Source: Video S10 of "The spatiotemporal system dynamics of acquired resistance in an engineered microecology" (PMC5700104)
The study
The authors built two non-motile E. coli strains. The killer constitutively makes the diffusible quorum-sensing molecule AHL; the prey carries a circuit in which AHL bound to LuxR switches on a lysis protein. Arabinose plus IPTG induce LuxR in the prey. They follow growth of both strains on rich LB agar over days.

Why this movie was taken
Prey colonies were picked from earlier plates with killer and tested on a high AHL dose. Videos S9-S11 re-test two isolates scored as AHL-sensitive (Prey S1 and S2) against fresh killer. Which isolate is shown here, and whether arabinose and IPTG are present, is not stated in the text available. In the standard setup, prey is spread over the whole plate and killer is dotted at the centre. Flatbed-scanner images, one per hour, 0 to 100 hr (printed clock), at 37 °C; standard plates are 8.5 cm across. Brightness reflects growth. Any red tint may be a computed overlay of the rate of brightness change (described for Videos S1 and S4), not fluorescence.

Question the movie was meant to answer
How does this previously exposed prey isolate grow across the plate over time and distance when killer is placed at the centre?

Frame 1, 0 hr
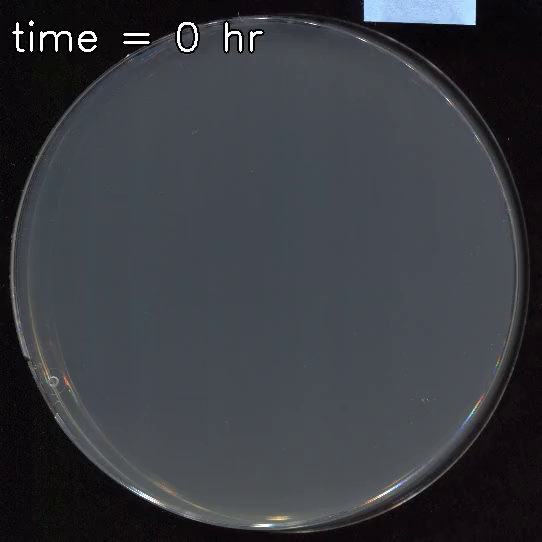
This plate holds two non-motile E. coli strains that interact through one diffusible molecule. In the standard layout, which I assume applies here, prey cells are spread over the whole agar and killer cells are dotted at the centre. The killer makes AHL constitutively, and the AHL diffuses outward through the agar. Prey carrying LuxR bind it, and the AHL-LuxR complex switches on a lysis protein that breaks the cell open. LuxR itself needs arabinose and IPTG, and whether they are present here is not stated.

Because neither strain swims, each lineage grows where it landed, so distance from the killer becomes a readout of AHL dose and arrival time. The prey must multiply before enough AHL reaches it, while all cells draw on the same nutrients. If this isolate, scored as sensitive, has kept a working circuit, growth should be suppressed around the killer and freer toward the rim; escape mutants could later appear inside that zone as separate colonies.

At 0 hr neither population has grown enough to scatter light: the agar is uniformly dark, with no lawn and no central killer spot even in the close-up. Cells are presumably present but too sparse to detect, so this frame is the pre-growth baseline and says nothing yet about killing.

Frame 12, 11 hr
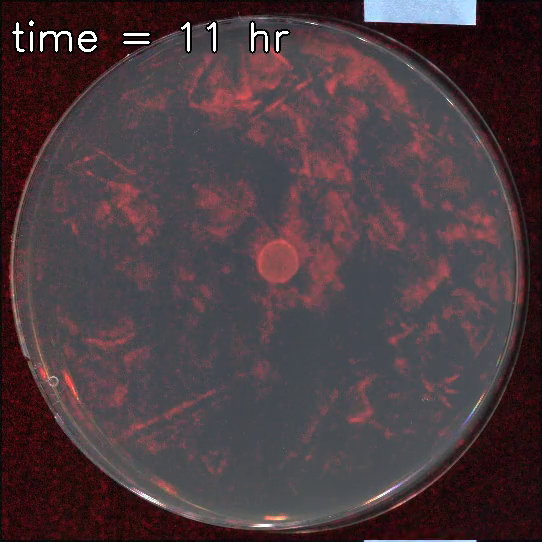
Both populations have now grown into view, the killer first. Its central spot emerges by 6 hr and strengthens through 9 hr, which supports the assumed layout. The killer probably leads because it was dotted as a dense inoculum, whereas the thinly spread prey needs more doublings to become detectable. Prey patches first show at 9 hr, mostly toward the rim with a little beside the killer, and by 11 hr they cover about a third of the plate. Their streaks and swirls probably record uneven spreading, since non-motile cells stay where they were deposited. The tint marks where brightness has changed over roughly the last five hours. On the study's standard killer-prey plate (Video S4), shown with and without it, it marks dimming as well as brightening; here the underlying brightness is rising, so it reports growth. The fine speckle also lies outside the dish, so it is noise.

Prey is rising right up against the killer, with no clear ring of suppression. AHL has probably reached these nearest cells, so either lysis lags behind growth, LuxR is uninduced, or these prey respond weakly. Timing alone cannot yet separate these.

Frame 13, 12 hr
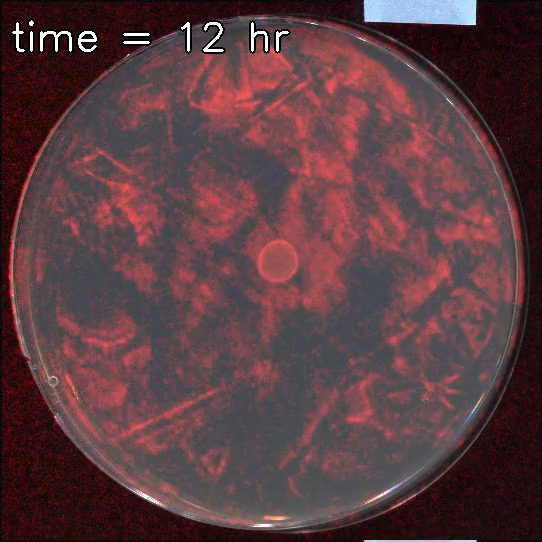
The prey is still multiplying faster than any lysis can remove it, including right beside the killer. Existing patches intensify in the same places, and the gaps between them fill with fainter growth. That fits local doubling of non-motile cells: thinly seeded areas become detectable a few divisions later, with no front sweeping across the plate. The remaining bare gaps lie at many distances from the killer, so they look like sparse seeding rather than killing.

The killer spot has barely widened, but its edge now stands out against a duller interior. The crowded interior is probably slowing as it depletes nutrients, while edge cells still draw on fresh agar. Slower growth need not stop AHL production.

Prey touching the spot has gained another hour of growth without a clearing. It is starting to lag, though: within about 2 mm of the killer it has gained roughly a third less brightness since 10 hr than equally dense prey 1-2 cm away. The dense killer may be taking its nutrients, or a little AHL-driven lysis may be offsetting division; the difference is still small.

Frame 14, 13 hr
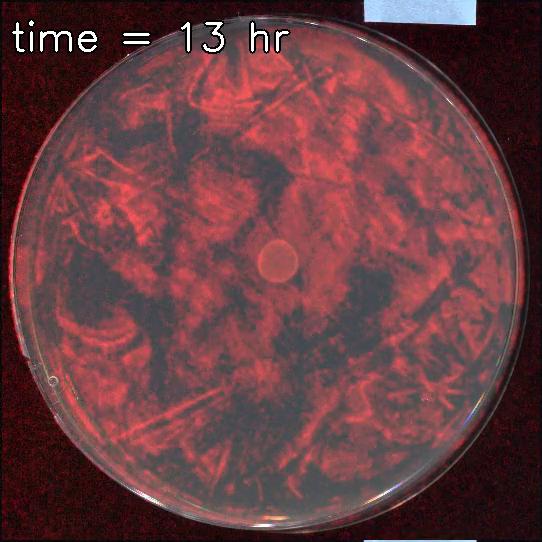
The prey is still in rapid growth over most of the plate, and sparsely seeded areas are now catching up. Faint patches between the killer and the rim have thickened and merged, and fine new streaks appear near the rim. On rich agar at 37 °C, E. coli can double two or three times an hour, enough to lift many local populations past detection together without any cells moving. The largest gaps persist both near the killer and close to the rim, which still points to uneven seeding.

Prey next to the killer also keeps gaining, but more slowly. Within about 4 mm of the spot it has brightened only about half as much since 11 hr as equally dense prey 1-2 cm away, and the spot's bright edge has begun to fade. Local density alone cannot explain that difference. Nutrient capture by the dense killer could, as could the first AHL-driven lysis: small molecules typically diffuse about a centimetre through agar in this time. No clearing has opened, so this is slowed growth, not visible killing.

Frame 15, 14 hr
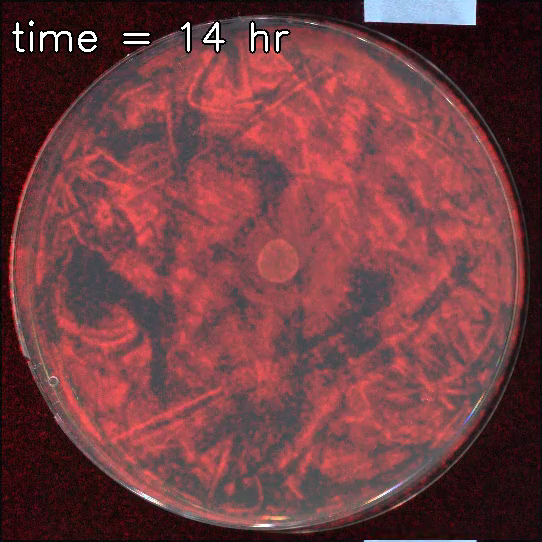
The prey is still growing almost everywhere, and its sparsest patches, including some close to the killer, are now reaching detectable density. Gaps just beyond the killer and partway to the rim break up and fill with faint, speckled growth, probably from scattered founder cells whose small clusters are becoming visible and merging. The largest gaps shrink only at their edges, so they probably received very few cells.

Prey around the killer is duller than much of the prey farther out because it is growing more slowly. Among patches of matched density, those within about 4 mm gain roughly half as much as those 1-2 cm away, and the lag fades out by about 1 cm. Thin patches near the killer lag too, but only by about a quarter. On the study's prey-only plate (Video S5), prey of the same density near the centre shows a much weaker and inconsistent lag, so the killer probably causes this one. The stronger effect on dense prey suggests shared nutrients drawn down from both sides, although AHL-driven lysis could also be trimming net growth. No clearing has opened, so sensitivity remains unproven.

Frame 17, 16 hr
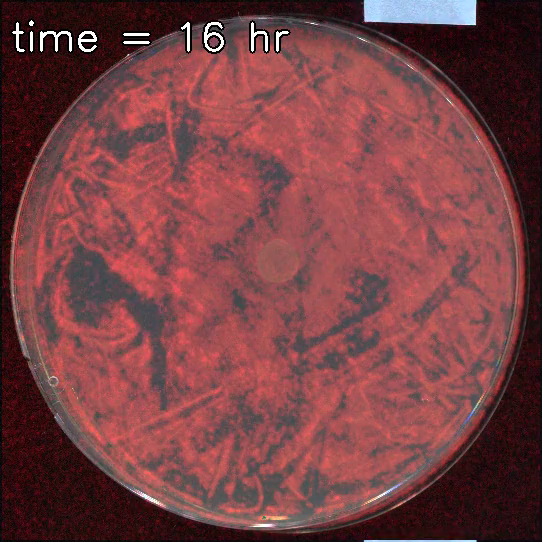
The prey lawn is probably moving from fast growth into slowdown, and the slowdown now extends far beyond the killer. The dense lawn dulls and evens out across much of the plate, including areas close to the rim, while thinner prey around the largest gaps, on the side where the lawn was patchiest, stays the most active. Away from the killer this follows how early each patch filled, as expected if crowded cells exhaust nearby nutrients first.

Beside the killer, distance still matters. Prey within 3-4 mm has brightened less over the last few hours than equally dense prey farther out, but the gap is narrowing: since 14 hr it has gained only about a quarter less, compared with about half earlier. Whatever held these cells back, whether competition from the killer or mild AHL-driven lysis, is therefore weakening.

The killer spot is still thickening at about two-thirds of its early rate, without widening, so its cells are slowing but have not stopped. Small breaks beside it look sharper, but similar breaks sharpen elsewhere as the surrounding lawn thickens. No clearing ring has formed; slow or delayed lysis remains possible.

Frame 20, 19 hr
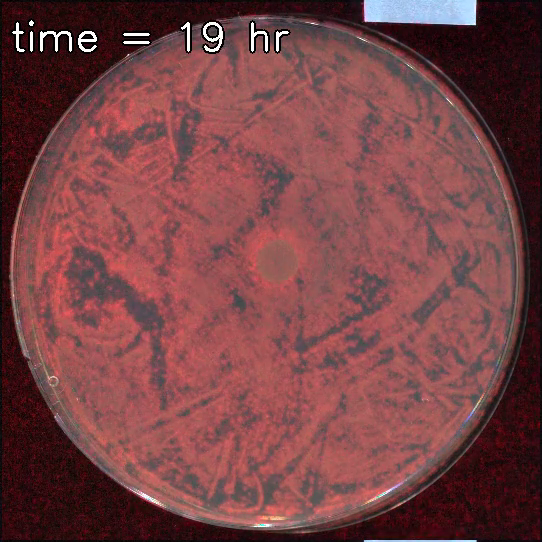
The prey immediately around the killer now grows faster than the rest of the lawn, reversing its earlier lag. A thin, speckled halo begins to emerge at the killer's edge around 17 hr, and by 19 hr it reaches roughly 2-3 mm into the prey, while most of the lawn keeps dulling. Density does not explain it, because neighbouring prey of similar density stays dull.

The underlying brightness inside the halo rises rather than falls, by about half as much again as in the lawn beyond, so this is net growth and not a wave of lysis. The same cells that were held back until about 16 hr are catching up. They may have kept nutrients that faster-growing prey already spent, or be using material released by cells that lysed earlier; growth at the killer's own edge is unlikely because the spot has not widened. No dark clearing has opened, so killing is not shown.

Farther away, small islands enlarge inside the big gap near the rim, probably colonies from rare founder cells still finding fresh nutrients as the crowded lawn slows.

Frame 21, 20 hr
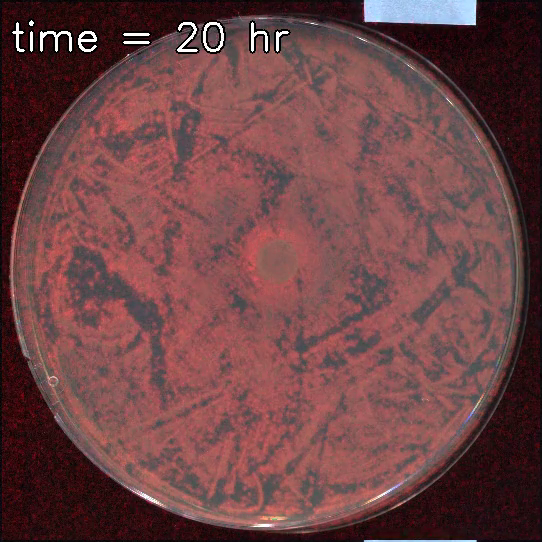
The prey's catch-up growth around the killer is spreading outward while the rest of the lawn keeps winding down. The speckled halo now reaches roughly 3-4 mm from the killer's edge, more strongly on one side. Its outer part is gaining while its innermost part has begun to fade, so the zone is moving. The killer spot itself has not widened. An advance of up to about a millimetre in an hour is faster than non-motile E. coli usually expand as a colony, so a diffusible influence is more likely than killer-edge growth. Because brightness is increasing inside the halo, the influence acts by permitting growth: perhaps nutrients spared while these prey were held back, nutrients freed by lysed neighbours, or a usable by-product from the killer. The movie cannot say which. The halo contains no clearing.

Prey around the large gap near the rim loses tint, but the gap itself keeps closing as its islands enlarge, with its bare area down by about 7% in this hour. These sparse founders still have nutrients that the crowded lawn is running out of.

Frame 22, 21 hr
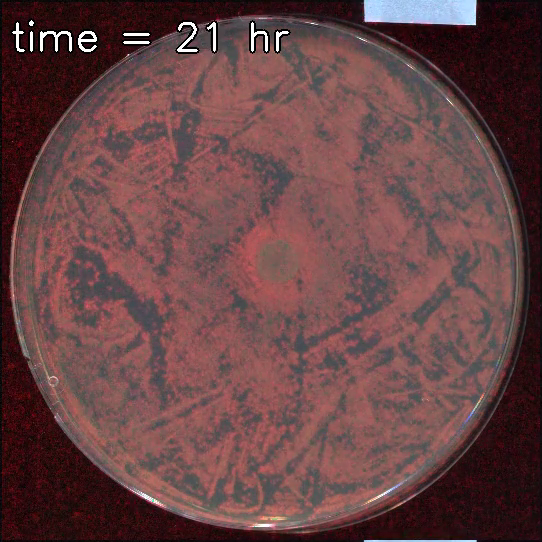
The growth zone centred on the killer is still spreading through the prey, though it is weaker at any one point. The halo reaches slightly farther, to roughly 4-5 mm from the killer's edge. On the side where it was strongest, its brightest part has softened into speckled streaks that lie a little farther out. A zone moving outward around a source that does not widen again fits something diffusing through the agar. Since brightness keeps rising here, nutrients spared or released close to the killer remain better candidates than lysis in progress. AHL could still have a part if it held these cells back earlier.

The killer has not stopped growing: its spot still thickens by nearly one brightness unit an hour, about the pace of the prey lawn, although it does not spread sideways. No clearing has opened around it.

Most of the distant lawn dulls further, probably on its way toward stationary phase. Islands in the large gap near the rim stand out more distinctly and keep their tint, so sparse founders probably still have local nutrients.

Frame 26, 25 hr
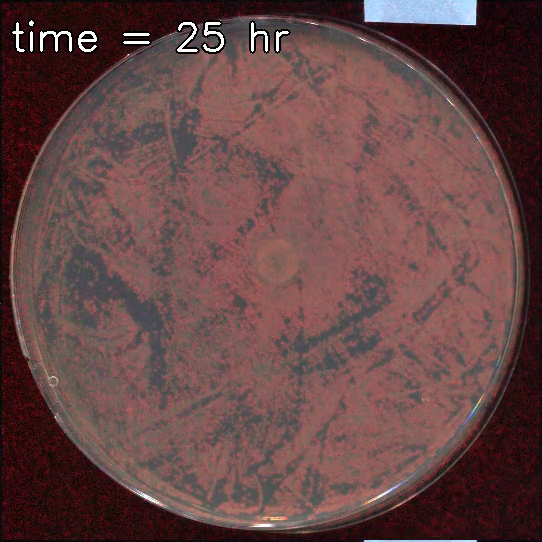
The killer-centred burst of growth is dying away and leaves no clearing. The halo weakens from 22 hr, drifts slightly outward as faint streaks on the side where it was strongest, and by 25 hr has nearly blended into the lawn. Prey beside the killer remains a continuous lawn, and within about 2 mm it is now at least as dense as the average lawn far away. The earlier lag has therefore been fully made up, which would not be expected if many of these cells had lysed. Modest early lysis followed by regrowth cannot be excluded.

The killer spot does not widen, but regains a little tint after thickening steadily since 21 hr.

Islands in the large gap near the rim dim in tint but keep enlarging: the gap's bare area falls by about a fifth since 21 hr, and the gap nearest the killer loses about half of its bare agar. Growth is therefore slowing in the lawn while sparse prey continues to spread locally, so the plate is not yet stationary.

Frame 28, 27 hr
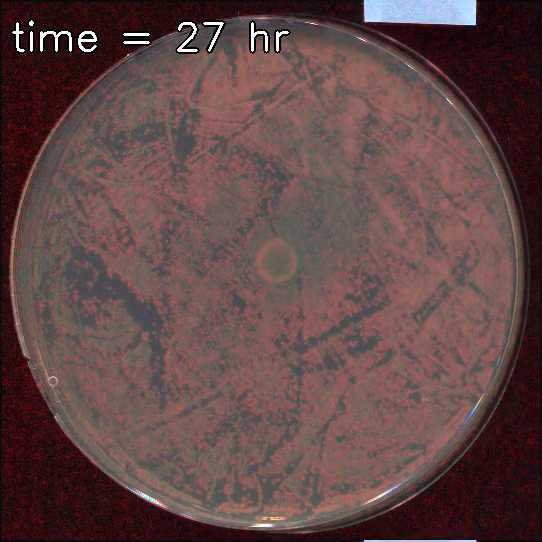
The prey's net growth is now falling fastest around the killer. A dull zone emerges beside the spot at 26 hr. By 27 hr it extends about 1 cm into the lawn on one side, with weaker patches farther out, while much of the distant lawn keeps its tint.

The zone is lopsided, but it is ordered by distance from the killer: activity rises steadily from the killer's edge to about 2 cm away. Close to the spot, dense and thin prey are equally dull, so crowding within each patch is not what sets the timing. Nutrients in the agar there may have run down first because the killer and the late-growing halo both fed from it. AHL-driven lysis could also be offsetting division, but the prey remains a continuous lawn with no clearing.

The killer's interior has now stopped thickening while its rim stays tinted, so edge cells probably still draw nutrients from outside; the spot has not widened.

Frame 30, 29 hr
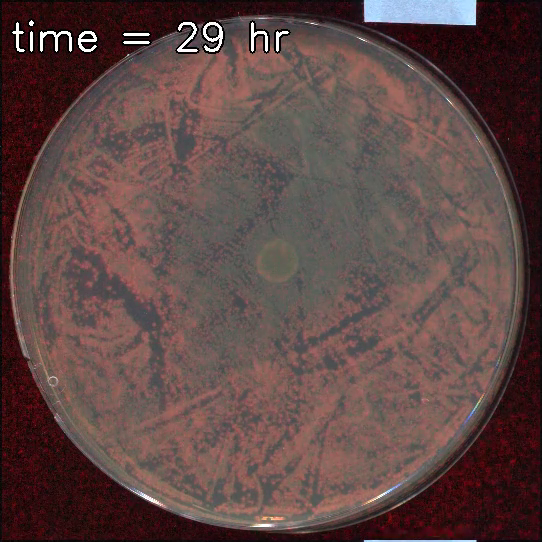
The prey's slowdown has become a broad zone around the killer. Net growth drops first on the side that dulled earlier, then on all sides by 29 hr, reaching roughly 1.5-2.5 cm from the spot. Lawn nearer the rim keeps or even strengthens its tint, including dense areas, so distance from the killer predicts prey behaviour better than density.

AHL-driven lysis offsetting division could contribute. The edge advances several millimetres an hour, too fast for cell spread, but a shallow AHL gradient could cross an effective dose over a wide area almost together. Two observations argue against a purely prey-specific effect. The killer's own rim also loses tint, and on the study's prey-only plate (Video S5) the lawn likewise quiets from the centre outward, so a centre-first slowdown does not need a killer. Shared nutrient depletion or accumulated waste is therefore at least as likely.

Small colonies beside the central gaps retain some tint, probably because they face less competition. The central lawn persists and nowhere dims, so killing remains unproven.

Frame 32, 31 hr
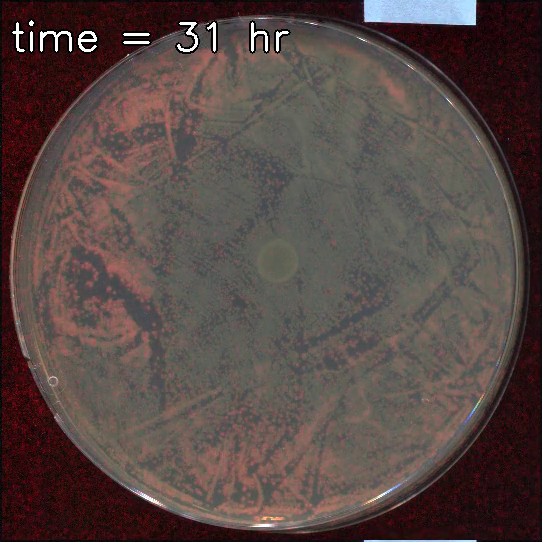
The prey's slowdown has now spread from the central zone across most of the plate. Net growth falls steadily through 30 and 31 hr. Distance from the killer still orders the shutdown overall: prey next to the spot is nearly quiet, while prey beyond about 3 cm keeps several times more activity, at every lawn density.

The pattern also has a side to it. Where the lawn is most continuous, the dull zone comes close to the rim, about 4 cm from the killer. Prey around the large gap and in the streaky lawn beyond it stays active at only 2-4 cm, as do patches near parts of the rim. Small colonies at the edges of gaps, even close to the killer, also keep about twice the tint of the continuous lawn at the same distance, although they should meet about as much AHL. A region with fewer mouths to feed probably keeps a nutrient reserve longer, so shared depletion explains both features, with the centre running out first.

The killer's rim has faded further without widening, consistent with shared depletion. The lawn persists without a clearing, so growth is ending without visible killing.

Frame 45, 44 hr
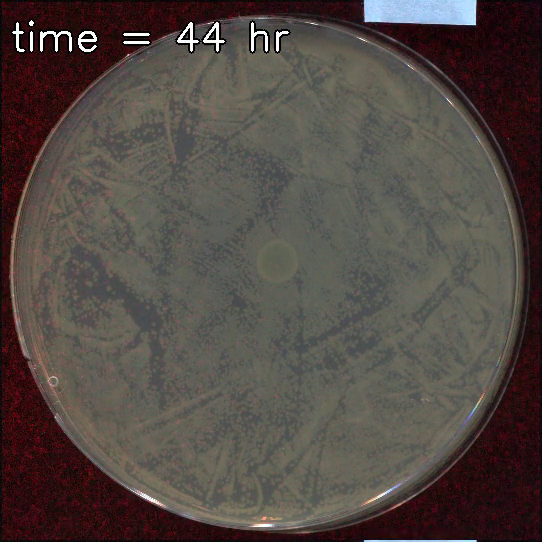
The prey has now stopped most of its net growth across the whole plate. The streaky lawn and the prey around the large gap near the rim are still active at 33 hr, weak by 35 hr and almost quiet by 38 hr, with little further change to 44 hr. Colonies in the gaps keep enlarging until about 35 hr, shrinking the bare agar of the large gap by about a sixth from 31 hr, and then nearly halt. Even sparse prey has therefore probably used up its local reserve, and the plate now looks close to stationary phase.

With the tint gone, standing biomass is easier to compare. The lawn within roughly 2 cm of the killer looks greyer, but it is on average only 5-10% less bright than the outer lawn, which owes its denser look mainly to scattered thick patches. The deficit does not deepen toward the killer: prey within 2-3 mm of the spot is at least as bright as the outer average. A graded loss of cells to AHL is therefore not visible, and uneven seeding or nutrient sharing is enough to explain the difference. The killer stopped thickening near 26 hr, has not widened, and still meets prey at its edge without a clearing.

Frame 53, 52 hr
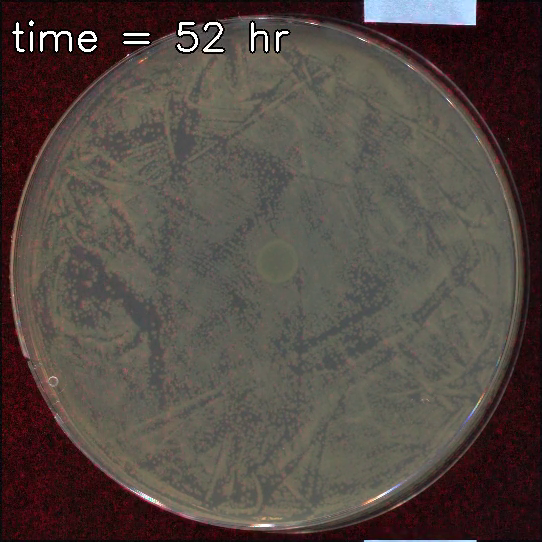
The prey has stayed close to stationary phase, with no clearing or regrowth over these eight hours. Gaps near the killer and near the rim keep their outlines, and the colonies inside them enlarge little if at all. Faint tint flickers along the streaky lawn and small colonies, and the lawn brightens by only about 1%, so at most it allows slight residual growth.

The lawn does not dim anywhere, and prey still meets the unwidened killer spot. That absence is informative: on the companion re-test in Video S9 and on the study's standard plate (Video S4), a ring of dimming is sweeping outward from the killer at this age. Any AHL still present here is not causing visible lysis. Starved cells generally make little new protein, so even prey with a working circuit may no longer make enough lysis protein. AHL may also be declining, since E. coli growing on LB usually turns it alkaline, and AHL rings open under alkaline conditions (PMC4029656). The movie cannot separate these from weak or uninduced sensitivity.

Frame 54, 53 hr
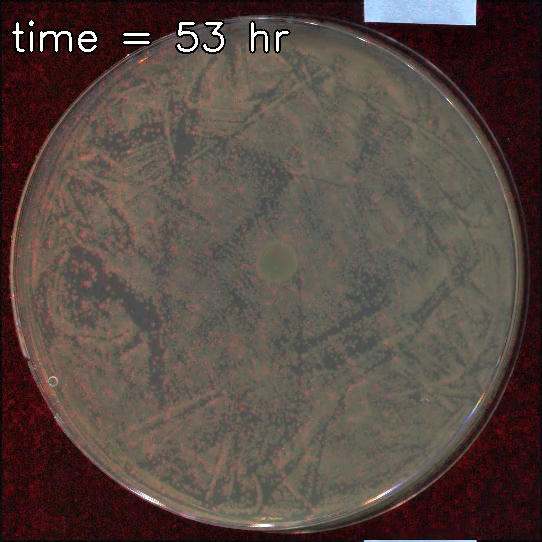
Neither strain visibly changes in extent over this hour, although the plate brightens slightly almost everywhere at once. The tint strengthens along prey streaks and small colonies around the large gap near the rim, and also around and across the killer spot, which brightens at least as much as the prey; bare agar gains least. A change that appears in one hour in two strains and at all distances from the killer is more like a scan-to-scan brightness shift than a shared burst of growth.

Slight growth on slower nutrients, such as amino acids or material from dead cells, is possible, but no colony measurably enlarges and no gap closes, so any gain is small. It would have to persist to count as regrowth.

Prey still meets the killer's edge without a clearing, and the change is a brightening and not a dimming. It therefore offers no sign of AHL-driven lysis.

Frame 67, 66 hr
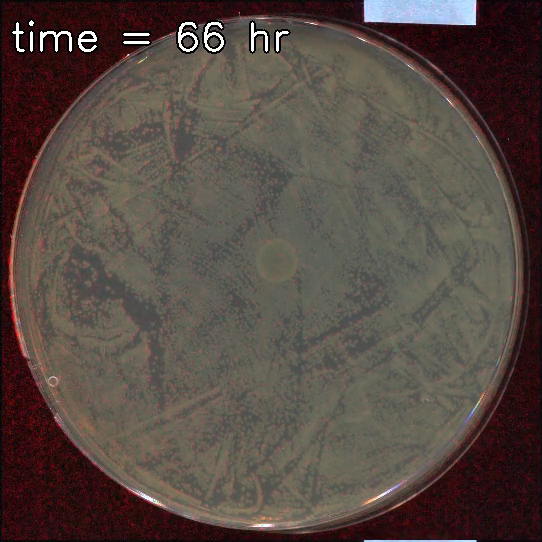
The prey has settled into a long stationary phase, and the slight brightening at 53 hr did not become regrowth. It weakens by 55 hr and is nearly gone by 57-60 hr, without enlarging colonies or narrowing gaps, so it was either a very brief gain or a scan-to-scan shift. The weak tint returning by 66 hr is strongest along the dish wall, so a small plate shift could explain it.

Sparse colonies still have bare agar beside them but do not spread into it, so nutrients or accumulated waste, rather than space, probably limit them. The lawn's persistence does not prove its cells are alive: in other E. coli cultures on LB, many cells lose viability over days, and intact dead cells still scatter light.

The killer spot keeps its width, although its rim is slightly more distinct, perhaps from minor residual edge growth. Prey still meets that rim, with no late clearing and no distinct new colonies that would suggest escape mutants.

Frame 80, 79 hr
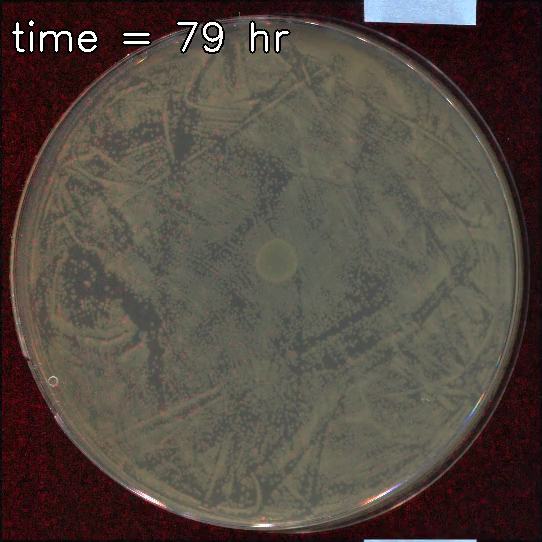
The prey remains in stationary phase, and neither strain gains visible ground over these 13 hours. Small prey colonies in the gaps keep their size and positions, and the bare agar beside them stays open, so starvation or accumulated waste still probably limits them. The tint along the dish wall flares again around 70-72 hr and fades by 75 hr without any matching colony growth, which supports a small plate shift over regrowth. The weak tint on prey streaks at 79 hr is likewise too slight to count as growth.

The killer spot is no wider, but both its core and its rim slowly brighten, by roughly a tenth of the brightness they had gained since inoculation, while the lawn and bare agar barely change. Its cells may be thickening slightly on residual or recycled nutrients; a change in the packing or optical properties of the aging colony could look the same. The process is too slow for the tint to register.

Prey still meets the spot, and the surrounding lawn does not dim. Any AHL left is therefore causing no visible late lysis, as expected if starved prey make little lysis protein or if this isolate responds weakly or is uninduced. These stable cells cannot distinguish those explanations.

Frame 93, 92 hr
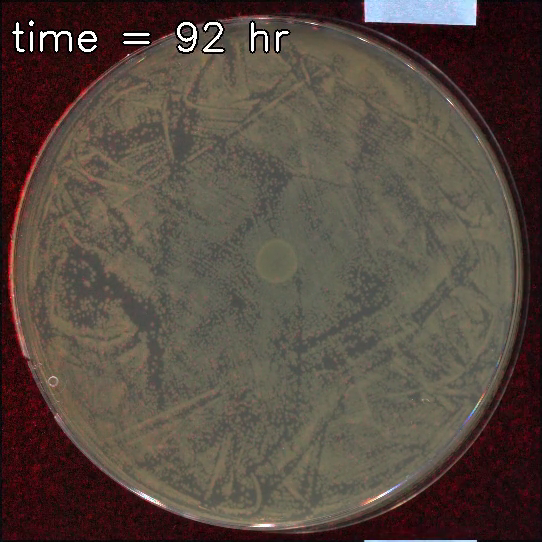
The prey remains in stationary phase, and this isolate still coexists with the killer after almost four days. Prey colonies in the gaps keep their positions and size, so starvation or accumulated waste probably still holds them. Tint gathers on their edges around 86-88 hr but fades by 90 hr without the colonies widening. The later flare along the dish wall on that side suggests a slight plate shift, not revived growth.

The killer spot is no wider. Its slow brightening continues to about 84 hr and then levels off in core and rim alike, so any late thickening is probably ending too. The rim's stronger look at 92 hr comes and goes and is weak evidence for edge growth.

Prey still touches that rim, with no clearing and no new colonies. Late AHL-driven killing is therefore not visible, although some dead cells could persist as intact, light-scattering bodies. Weak sensitivity, missing induction and starvation-limited lysis all remain possible.

